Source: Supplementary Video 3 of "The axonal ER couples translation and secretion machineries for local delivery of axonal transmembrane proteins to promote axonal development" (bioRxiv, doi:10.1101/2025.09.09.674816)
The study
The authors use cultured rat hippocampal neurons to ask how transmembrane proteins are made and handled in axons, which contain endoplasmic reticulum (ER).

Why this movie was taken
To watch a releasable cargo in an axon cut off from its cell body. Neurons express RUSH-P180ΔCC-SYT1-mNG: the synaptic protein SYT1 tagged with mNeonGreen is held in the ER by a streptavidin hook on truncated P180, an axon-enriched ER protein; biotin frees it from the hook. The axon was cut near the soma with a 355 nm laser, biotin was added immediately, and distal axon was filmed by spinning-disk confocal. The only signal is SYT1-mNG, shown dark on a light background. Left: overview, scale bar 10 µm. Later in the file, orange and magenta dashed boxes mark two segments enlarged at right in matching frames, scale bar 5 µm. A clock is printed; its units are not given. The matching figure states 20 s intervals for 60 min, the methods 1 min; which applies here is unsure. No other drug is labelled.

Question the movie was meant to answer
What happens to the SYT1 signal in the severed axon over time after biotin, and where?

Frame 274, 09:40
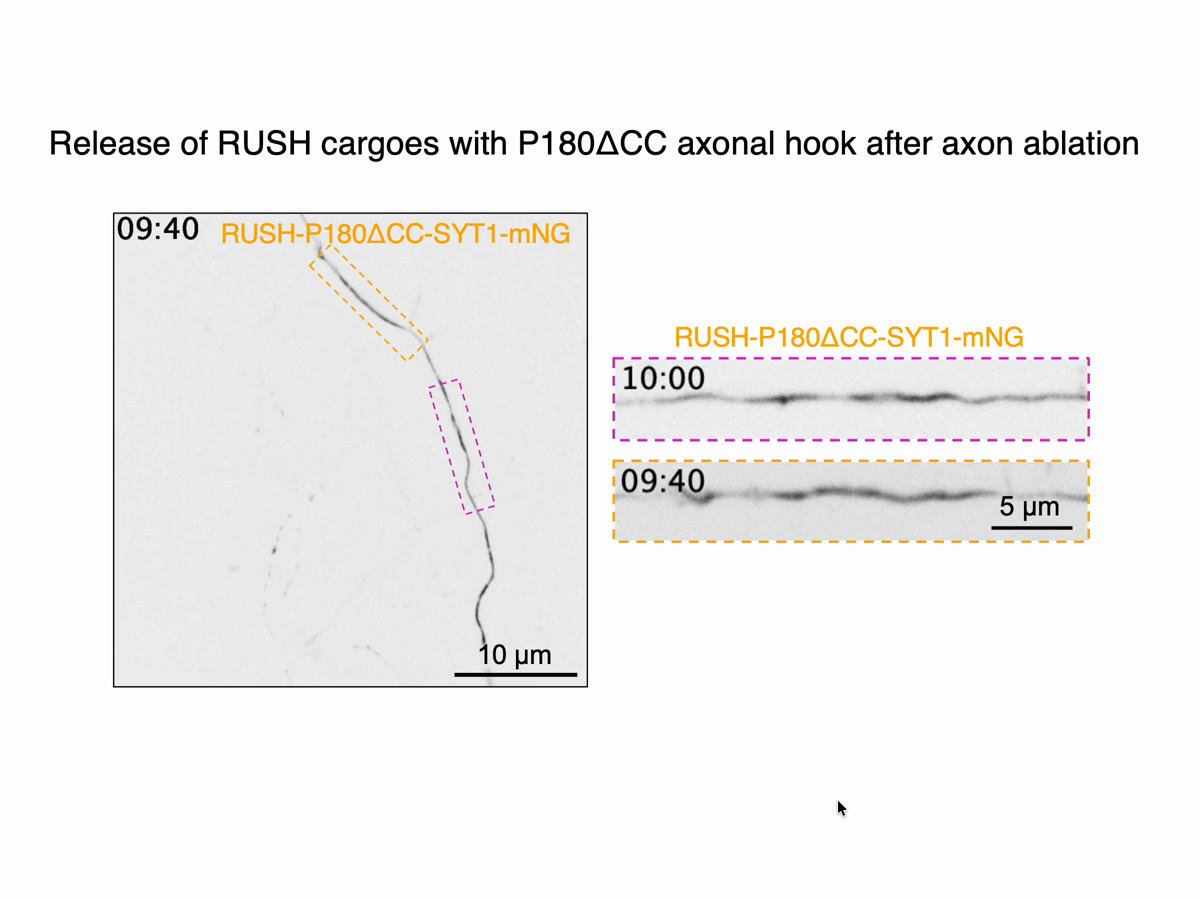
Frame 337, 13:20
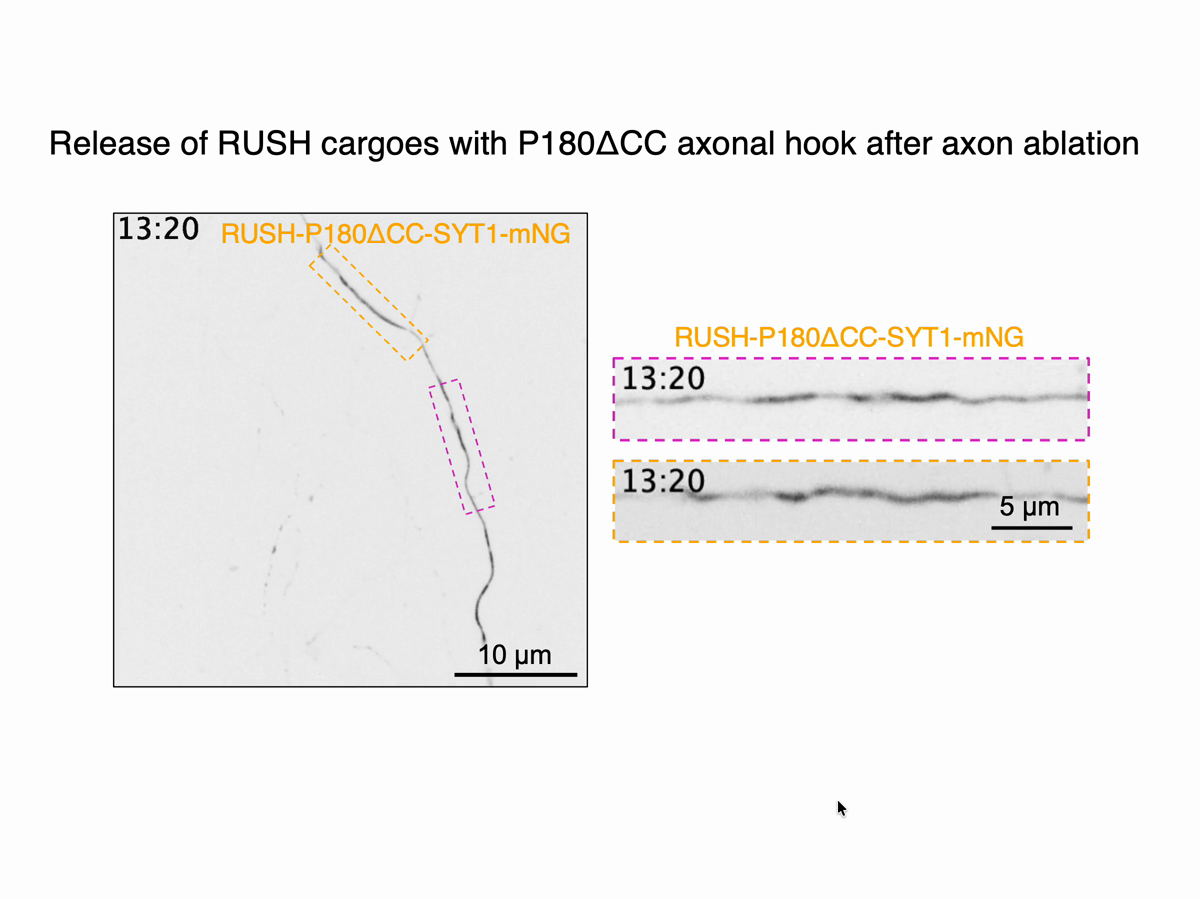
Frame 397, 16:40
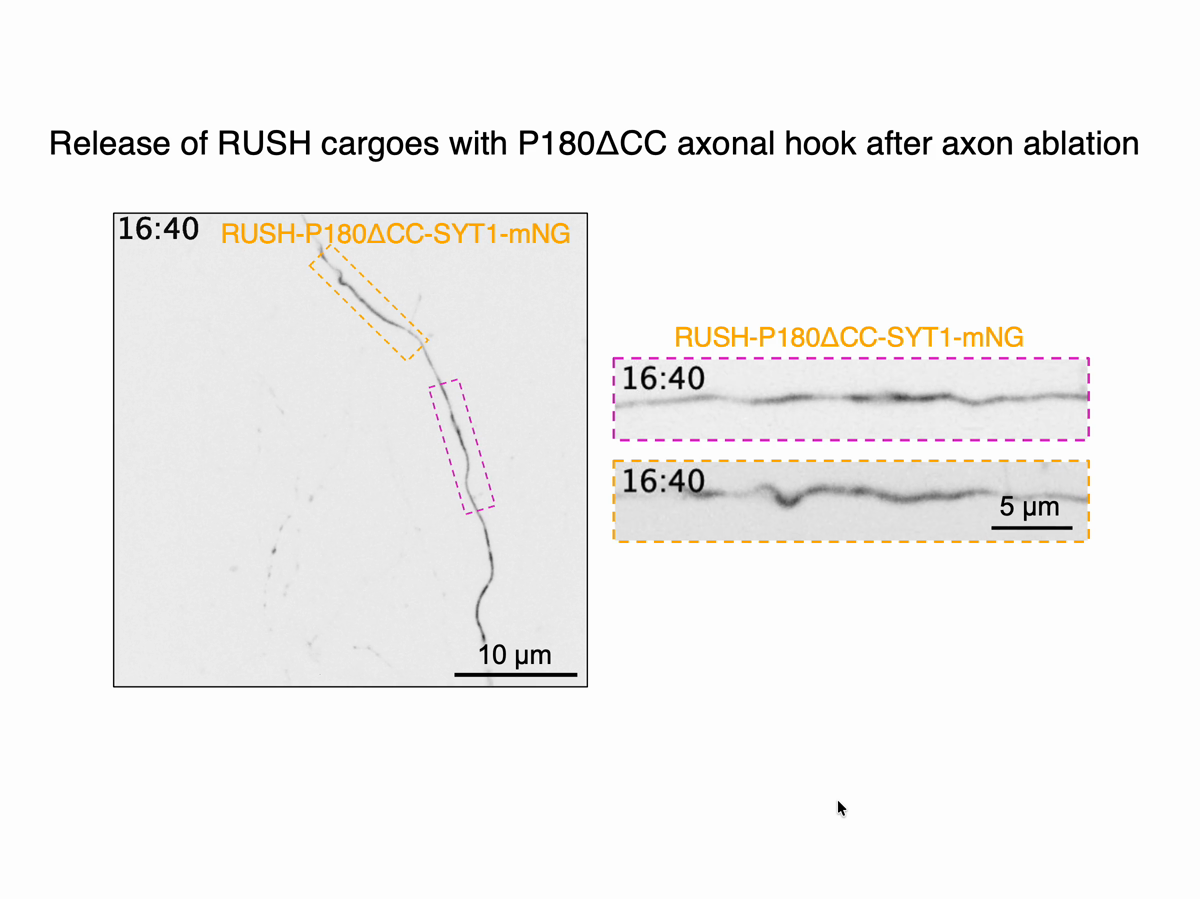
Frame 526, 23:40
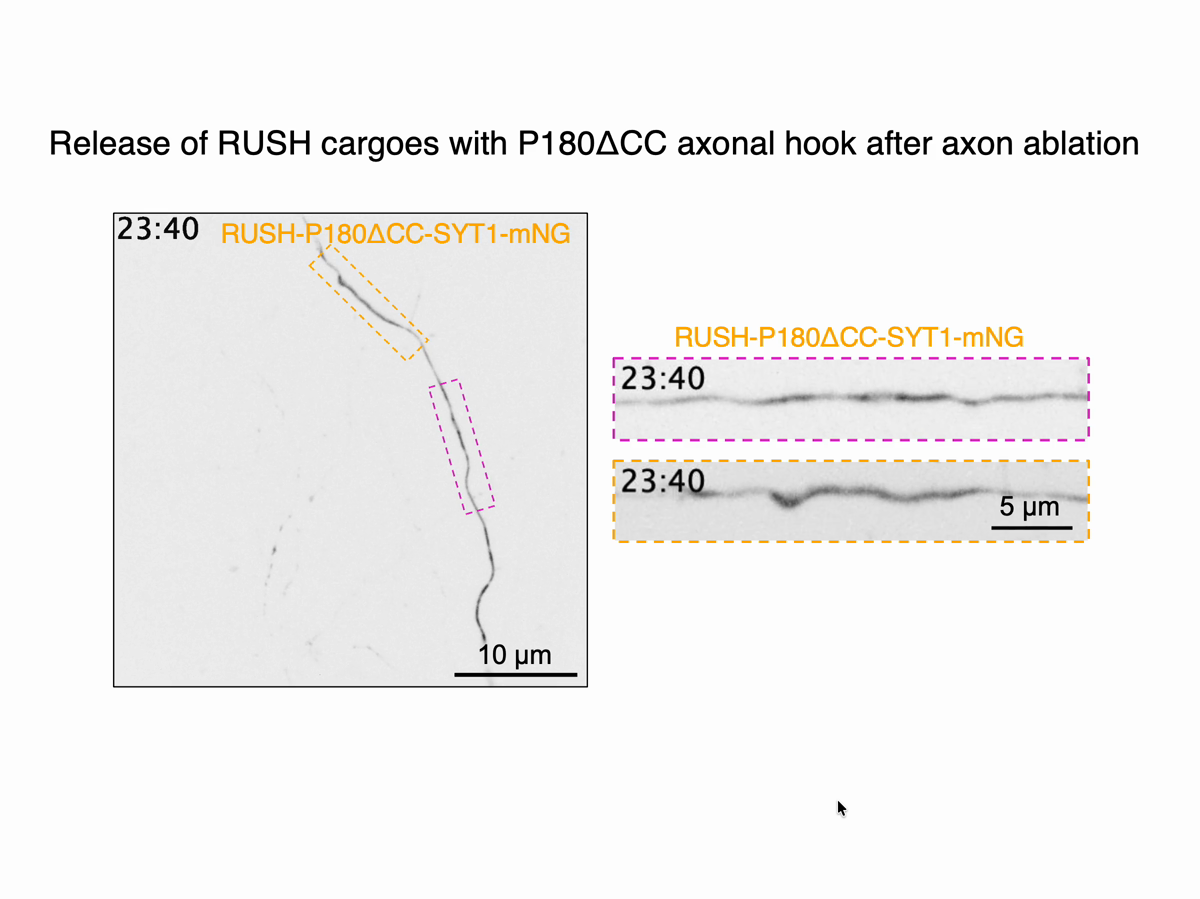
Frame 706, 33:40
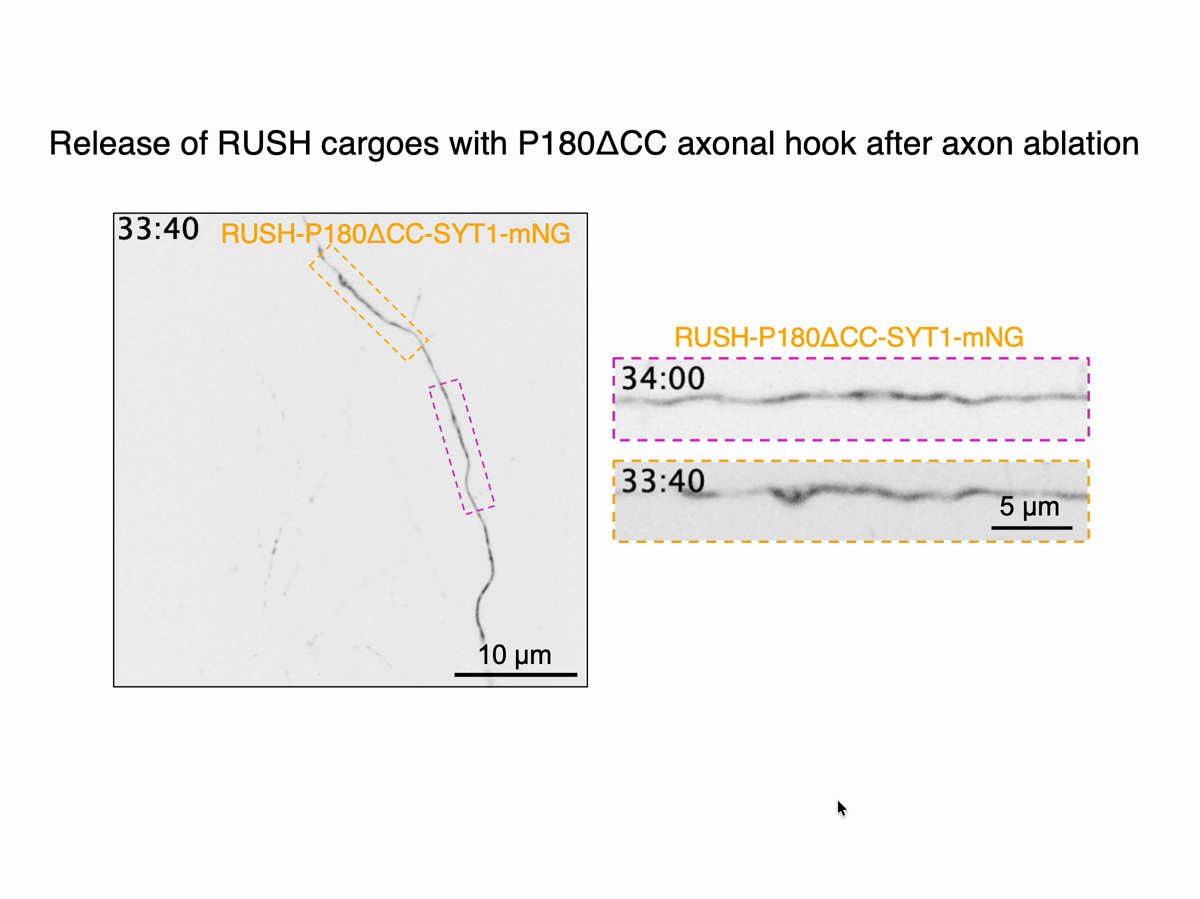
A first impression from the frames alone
A dense site persists for over 20 minutes, then a mobile SYT1 compartment leaves it. Seen: the end of the main orange stretch becomes a compact dense spot by about 12:20, kinks at 16:00-16:40 and is an uneven clump by 31:00-33:40. At about 35:40 a dense spot leaves it toward the magenta segment. The clump then flattens, and the kymograph line through the orange segment thins and fades after roughly frame 760. This is the only mobile compartment in the movie whose starting point lies inside the field. It is therefore the best candidate for cargo gathering in the severed axon and leaving as a carrier. Inference: it could be slow filling of an ER exit site or ER-Golgi-like intermediate, or a paused endolysosome overlying the ER that resumed moving. That end of the strand was already dense early, so accumulation is not proven.

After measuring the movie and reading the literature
Packet leaving SYT1 clump may have arrived there
In one axon cut from its cell body, the protein SYT1 built up at one spot and a packet later moved away, an event the authors mark as newly released cargo; but signal seems to reach the spot from elsewhere about five minutes before the packet leaves, so this single event does not prove that the packet formed there.

Two things weaken the idea that cargo gathered at this spot and then left as a new carrier: signal appears to arrive from outside shortly before, and the tests that would name the packet were not made. This is one event in one cut axon, and the authors already mark it.

The gathering is real. Between the first five minutes and 30-35 minutes the site gains 41% per length of strand after correcting for its kink, while the neighbouring strand loses 14-30%. Of 15 windows tested along both segments, only this one rises at least 1.4-fold and then falls well below its start; three of eight magenta windows also roughly double, later on. Drift is negligible.

A dark spot leaves at about 35:40, covers 7.8 um in 3 minutes and stops. Signal rises in the flank as it crosses, then further on. The site keeps fading afterwards, so leaving was not a single emptying.

The overview, free of the clock label, shows what the inset hides. From 30:00 to 31:00 the strand beyond the site loses signal, a faint dot stands in the gap in one frame, and the clump core steps up by 1131 units, more than five times its usual frame-to-frame change. When the packet leaves, the core loses 1130. It had declined in between, so the equality may be chance. My reading, an inference, is that a carrier probably reached the site, paused for about five minutes and went on, on top of slower local gathering. I put this at 40%, local loading and exit at 30%, and sliding ER at 20%. A bend does travel with the packet, but another travelled the same stretch at 31:00-35:00 with no packet, so bending does not identify a carrier. Nor is this the only mobile spot with an origin in view: another track starts past the magenta site at about 45:40.

Figure 2i, left, arrows this clump from 25:00 and the spot at 36:00 as new cargo exiting the ER; its stills skip 30:00-30:40. Figure 2f and Video 2 show spots on bent ER at 2 of 2 sites in an intact axon, without departure from a gathered clump. Figure 2j shows moving spots in other cut axons, so the paper's wider claim does not rest on this event. Concentration of cargo at exit sites before departure is known in cell lines (PMC7390636).

Cause and identity are untested. Bleaching both sides of the clump, with SEC23A, LAMP1 and ER markers, would decide.

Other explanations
1. Local loading and exit from an axonal exit site, as the authors say (about 30%). For: net rise from about 14 min, well before the arrival; loss next door; exit sites exist in these axons and pulling them away lowers cargo number (Fig. 3). Against: the step at 31:00; no exit-site marker; site already dense at 0 min.
2. ER material or slack sliding along the axon with SYT1 in it (about 20%). For: near-constant total, loss from neighbouring strand, bends that travel. Against: 1 of 2 bends moved without a packet, and the flank returned to baseline after the spot passed.
3. Endolysosome or autophagosome (about 8%, overlaps with a passing carrier). LAMP1 organelles move in cut axons (Supp. Fig. 4); no second marker in this axon.
4. Geometry, focus or bleaching as the whole cause (about 2%): arc correction leaves +41%, drift and total are stable.

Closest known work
Source preprint (10.1101/2025.09.09.674816), opened in passages: the same event, arrowed as new cargo leaving the ER. Left as new: only the signal balance, the apparent arrival at 30:20-31:00 and the packet-free bend, n = 1.
PMC7390636, opened in passages: RUSH cargo concentrates at COPII sites and leaves in Rab1 carriers; non-neuronal lines, toward the Golgi.
PMC11338522, opened in passages: axonal ER and P180 in rat neurons, P180dCC does not recruit ribosomes; no cargo release.
PMC5624785, abstract only: Golgi-independent local trafficking in dendrites.
PMC5797086, abstract opening only: membrane protein synthesis in isolated squid axon.

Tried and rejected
My first report said no spot was seen arriving. That check used the inset, where the clock hides part of the outer strand; a first overview crop also cut that side off. The full overview trace shows the likely arrival, so I withdraw it. Also withdrawn: that the bend travels with the packet as a rule (1 of 2), and that this is the only mobile spot starting in the field. A bend search by maximum failed because the shift was negative; the minimum found both bends. A check's frame count failed; clock changes replaced it.

